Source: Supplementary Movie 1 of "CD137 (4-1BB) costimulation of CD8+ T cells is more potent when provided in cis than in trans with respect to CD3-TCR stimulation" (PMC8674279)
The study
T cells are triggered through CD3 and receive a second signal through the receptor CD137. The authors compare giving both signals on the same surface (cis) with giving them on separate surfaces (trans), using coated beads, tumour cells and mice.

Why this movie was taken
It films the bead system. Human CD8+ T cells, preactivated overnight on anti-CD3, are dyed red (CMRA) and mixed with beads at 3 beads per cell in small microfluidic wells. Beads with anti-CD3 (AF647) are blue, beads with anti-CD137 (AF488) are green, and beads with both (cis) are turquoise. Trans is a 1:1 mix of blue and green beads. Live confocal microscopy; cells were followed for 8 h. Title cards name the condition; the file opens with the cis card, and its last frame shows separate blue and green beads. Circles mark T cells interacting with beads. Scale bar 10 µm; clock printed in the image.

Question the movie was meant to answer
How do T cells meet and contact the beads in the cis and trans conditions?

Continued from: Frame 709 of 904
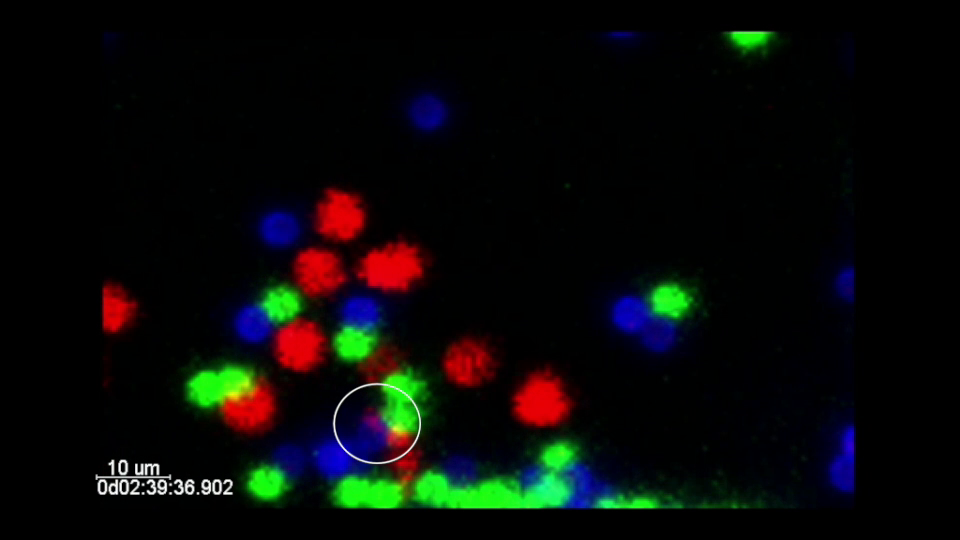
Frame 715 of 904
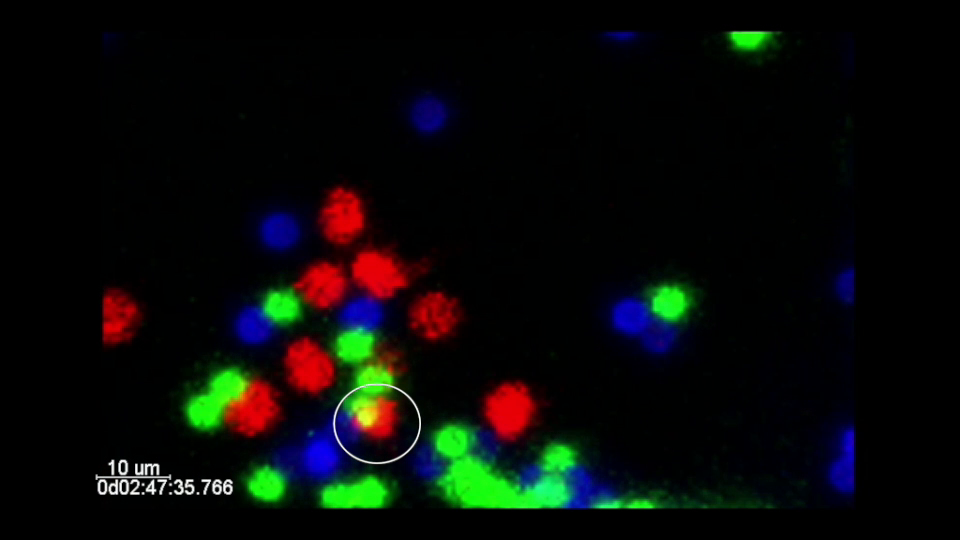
The circled T cell appears to contract around its contacts and draw both ligands close together. By 2 h 44 min its thin, bent body gathers into a compact one and the lower limb disappears, while the two anti-CD137 beads shift about 3 µm toward the anti-CD3 side, reaching about 4–6 µm by 2 h 48 min. Then one anti-CD137 bead overlaps the cell broadly and the dim anti-CD3 bead remains at its edge, so simultaneous CD137 and CD3 engagement stays plausible. Actomyosin pulling through an adherent contact would explain this, and regathering again argues against fragmentation, although a change of focus could contribute.

Nearby anti-CD137 beads also rearrange by several micrometres with no visible cell on them, so pulling is not the only possible cause. The central mixed pair swings toward a neighbouring T cell and returns within 8 min, without a lasting hold.

The longest-held cell keeps its pivoting anti-CD137 beads. Others still crawl: one travels about 7–8 µm toward the central pair, while a cell above it extends a faint process away from the anti-CD3 bead, possibly a trailing tail.

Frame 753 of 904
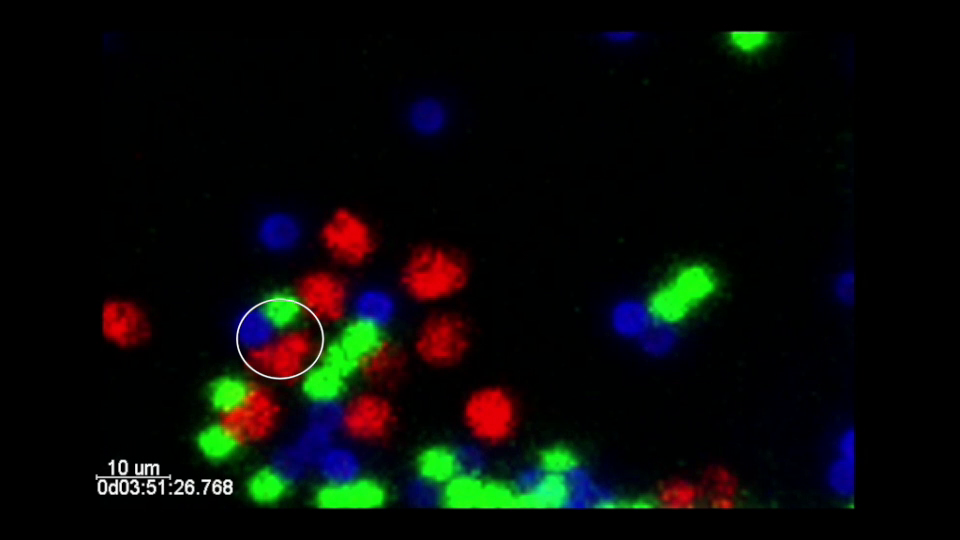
The T cells are still trading partners, and access to both ligands is again temporary for the previously circled cell. By 2 h 59 min it no longer overlaps the anti-CD137 beads, which have lined up with the central pair's bead, so the compaction I described did not secure a dual hold. This cell stays beside the dim anti-CD3 beads, extends a faint process at 3 h 39 min and regathers by 3 h 51 min, suggesting reversible protrusion rather than breakup.

The circle has passed to a cell that reaches the upper mixed pair by 3 h 11 min. It remains there for 40 min, stretching downward, then spreading beneath the anti-CD3 bead with the anti-CD137 bead within reach. CD3-triggered arrest with ongoing actin remodelling is plausible; dual engagement is unproven.

The longest-held cell keeps both anti-CD137 beads as they part around it again. The cell that had a possible tail leaves the central anti-CD3 bead. A lone anti-CD137 bead crosses about 20 µm to join the distant mixed trio with no visible cell, so beads can also assemble by drift or rolling.

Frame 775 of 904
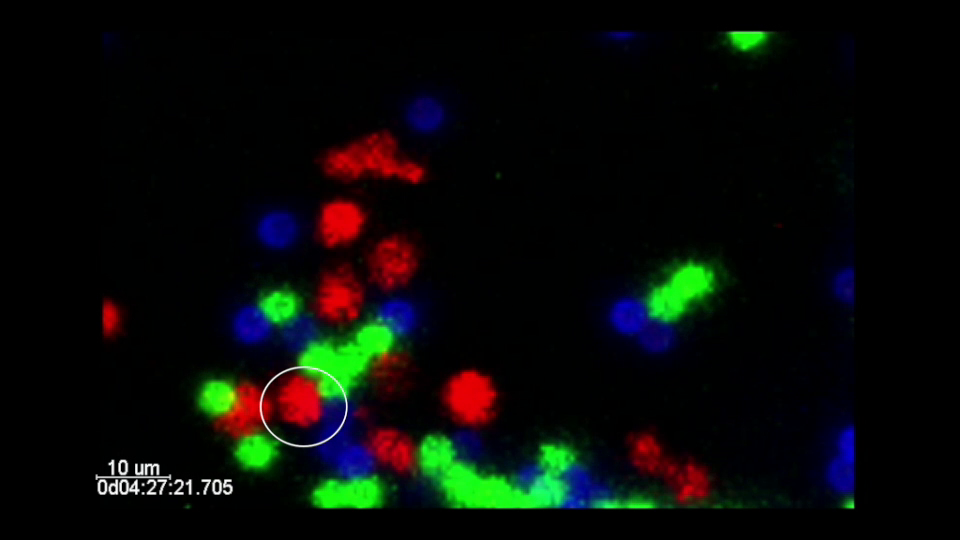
The circled T cell lets go of the upper mixed pair by 3 h 59 min, so the CD3-triggered arrest I suggested was at most temporary. It appears to slip past the longest-held cell, abuts a single anti-CD137 bead at 4 h 03 min and overlaps it at 4 h 07 min. It then turns back, and by 4 h 11 min it lies rounded between anti-CD137 beads and dim anti-CD3 beads. It is still there at 4 h 27 min, so CD137 and CD3 engagement at separate patches is plausible, though its close overlap with the longest-held cell leaves its identity slightly uncertain.

During that return the anti-CD137 bead moves about 15 µm the same way and joins the anti-CD137 chain, with the cell still touching it at 4 h 11 min. Having overlapped it just before, the cell probably carried or pushed it. A dim anti-CD3 bead seems to relocate in the same direction and both end farther along than the cell, so local flow could contribute.

The longest-held cell keeps both anti-CD137 beads. Away from the beads, another T cell crawls off and becomes two-lobed, then a three-lobed body about 14 µm long. This is consistent with strong cortical remodelling without bead contact, though blebbing or damage is possible.

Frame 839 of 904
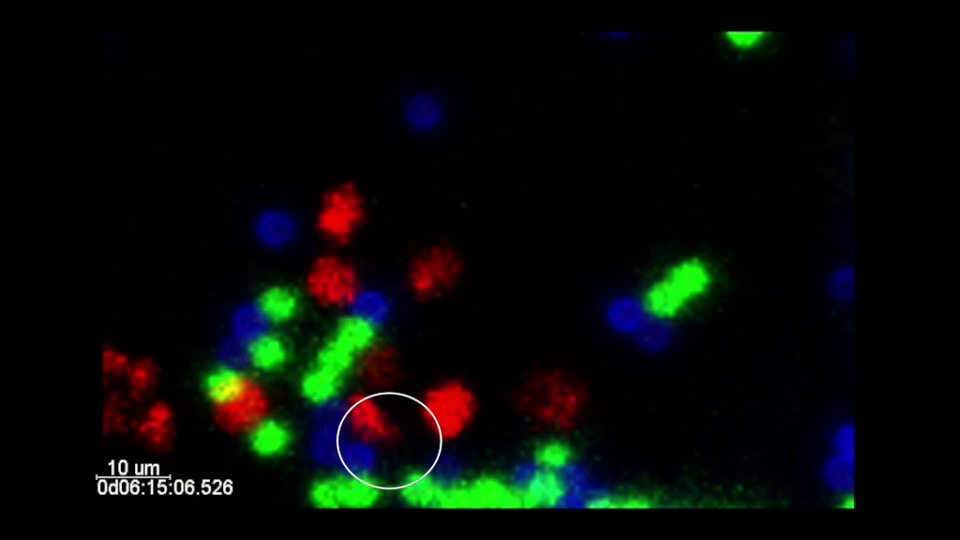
The T cells keep favouring temporary contacts: the previously circled cell leaves between 4 h 59 and 5 h 03 min, ending about three-quarters of an hour between the two bead types, and crawls below the cluster. Meanwhile one anti-CD137 bead and a dim anti-CD3 bead shift several micrometres toward the upper mixed pair. A neighbouring T cell enters the gap and may have pushed them.

The circle passes to a cell beside the anti-CD3 beads. Over more than an hour it spreads into a dim, ragged crescent, then gathers into a compact body against them by 6 h 15 min. CD3-supported adhesion with cortical remodelling is plausible, but dual engagement is not evident; blebbing or a focus change remains possible.

The longest-held cell keeps both anti-CD137 beads, one now overlapping it more. The three-lobed cell draws out to roughly 18 µm, its broad end leading and a thin tail lagging, then shortens and travels on as a crescent. This front-to-rear polarity suggests crawling with a uropod-like tail and favours motility over fragmentation. The ragged bodies at the far left could be motile or damaged cells.

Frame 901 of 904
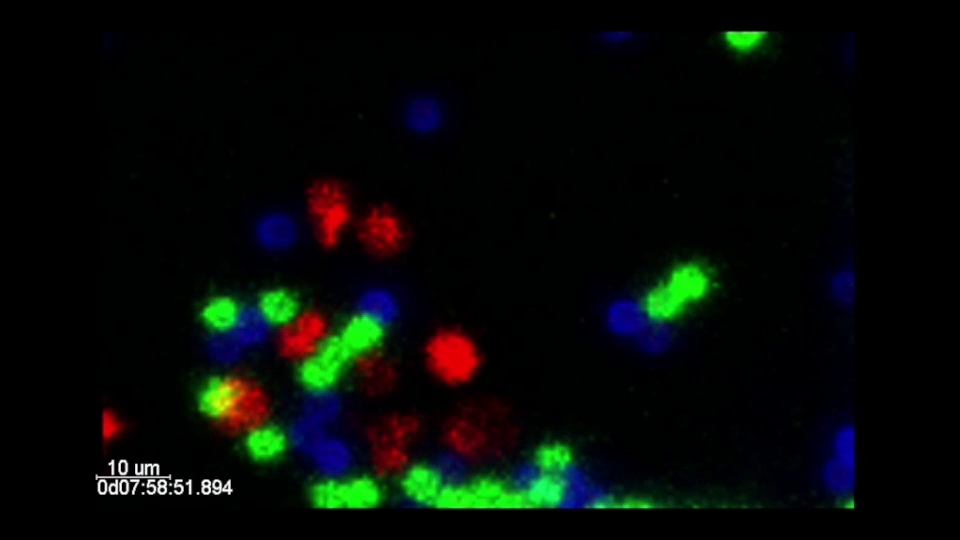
The trans sample ends with mostly temporary holds. The circled T cell stays with its anti-CD3 beads until about 7 h 15 min, opening into two lobes at 6 h 51 min and regathering against them by 7 h 03 min. From 7 h 19 min it loosens into a dim, ragged body that repeatedly nears and leaves the beads, ending about 2–3 µm away. CD3-supported adhesion with actomyosin remodelling is plausible, but the contact was probably not permanent.

Two lasting partnerships involve anti-CD137 beads. The longest-held cell still overlaps one after nearly 8 h. A second, dim body also remains beside the central pair's anti-CD137 bead, as it has through most of the recording, so long holds are possible in trans. Nonspecific adhesion is not excluded, and the dim body may be damaged or out of focus.

Between 7 h 35 and 7 h 39 min an anti-CD137 bead relocates about 8 µm beside the anti-CD3 beads; a T cell enters the vacated gap only afterwards, which weakens pushing as the explanation. This cell ends against the anti-CD137 chain with anti-CD3 nearby, so dual access is possible.

A cell above the cluster looks pinched in two near 7 h 35 min, then regathers by 7 h 59 min, so apparent splitting can be reversible. A bright cell stays round near one place from 6 h 31 min without a clear bead contact, so arrest alone does not prove engagement.

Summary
Clustered CD3 activates T cells, and CD137 adds costimulation through TRAF and NF-κB [PMC6262405]. Cis beads offer both ligands at one contact; trans beads require two contacts, together or in succession.

In cis, round cells began exploring the beads. One cell overlapped its bead from about 32 min to the end at 7 h 59 min and carried it about 8–9 µm and back during the first hour. Another docked on a bead pair at about 1 h 40 min, turned dim and ragged, and ended as two dim bodies beside it, possibly dying. Others touched beads and left.

In trans, cells started round, changed shape by 12 min and then mostly exchanged partners. One held anti-CD137 beads for nearly 8 h as they pivoted around its edge, and a dim body stayed beside another anti-CD137 bead for most of the recording. One cell stayed within about 2 µm of both beads of a mixed pair for some 40 min. Another contacted both bead types around 2 h 12–2 h 48 min, but left the anti-CD137 beads by 2 h 59 min. Later circled cells stayed at beads for about 40 min to more than an hour, stretching and regathering. Actin-driven motility and cortical pulling are the likely basis, but neither was measured.

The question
The movie answers this partly. In both conditions, motile T cells mostly reach beads by crawling, and many encounters end without a hold. In cis, one touch offers both ligands, and two contacts last for hours (frames 221–451). In trans, cells meet the two bead types in succession or, where the beads touch, together at separate membrane patches (frames 629–653, 691–715, 765–793). That dual access lasted up to about three-quarters of an hour; the lasting trans partnerships were with anti-CD137 beads (frames 613–901). With one field per condition, few cells and uneven crowding, the movie cannot rank contact frequency or duration. It reports no receptor signalling, and the single imaging plane leaves gripping versus overlying unresolved.

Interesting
1. The longest trans hold was on anti-CD137 beads that parted and regathered around the cell. CD137 binding may anchor beads to flowing cortex without a CD3 stop signal. Confidence: moderate for attachment, low for CD137 dependence. Test with isotype-coated beads, CD137-knockout cells and actin inhibitors.

2. Separate beads formed mixed clusters, some touching at time zero, and an anti-CD137 bead travelled about 20 µm to join a distant trio with no visible cell. Trans cells could thus receive near-simultaneous signals. Confidence: high for clustering, low for signalling consequences. Test with bead-only controls, immobilised beads at set spacing, and calcium and NF-κB reporters.

3. Several cells became lobed and regathered, one even after looking pinched in two, yet by 7 h 59 min many were dim and ragged while one stayed bright and round. This could mix motility with damage; uniform bleaching would not explain the difference, though focus might. Confidence: moderate for reversible shape change, low for death. Test with F-actin and viability reporters, z-stacks and bead-free cells.

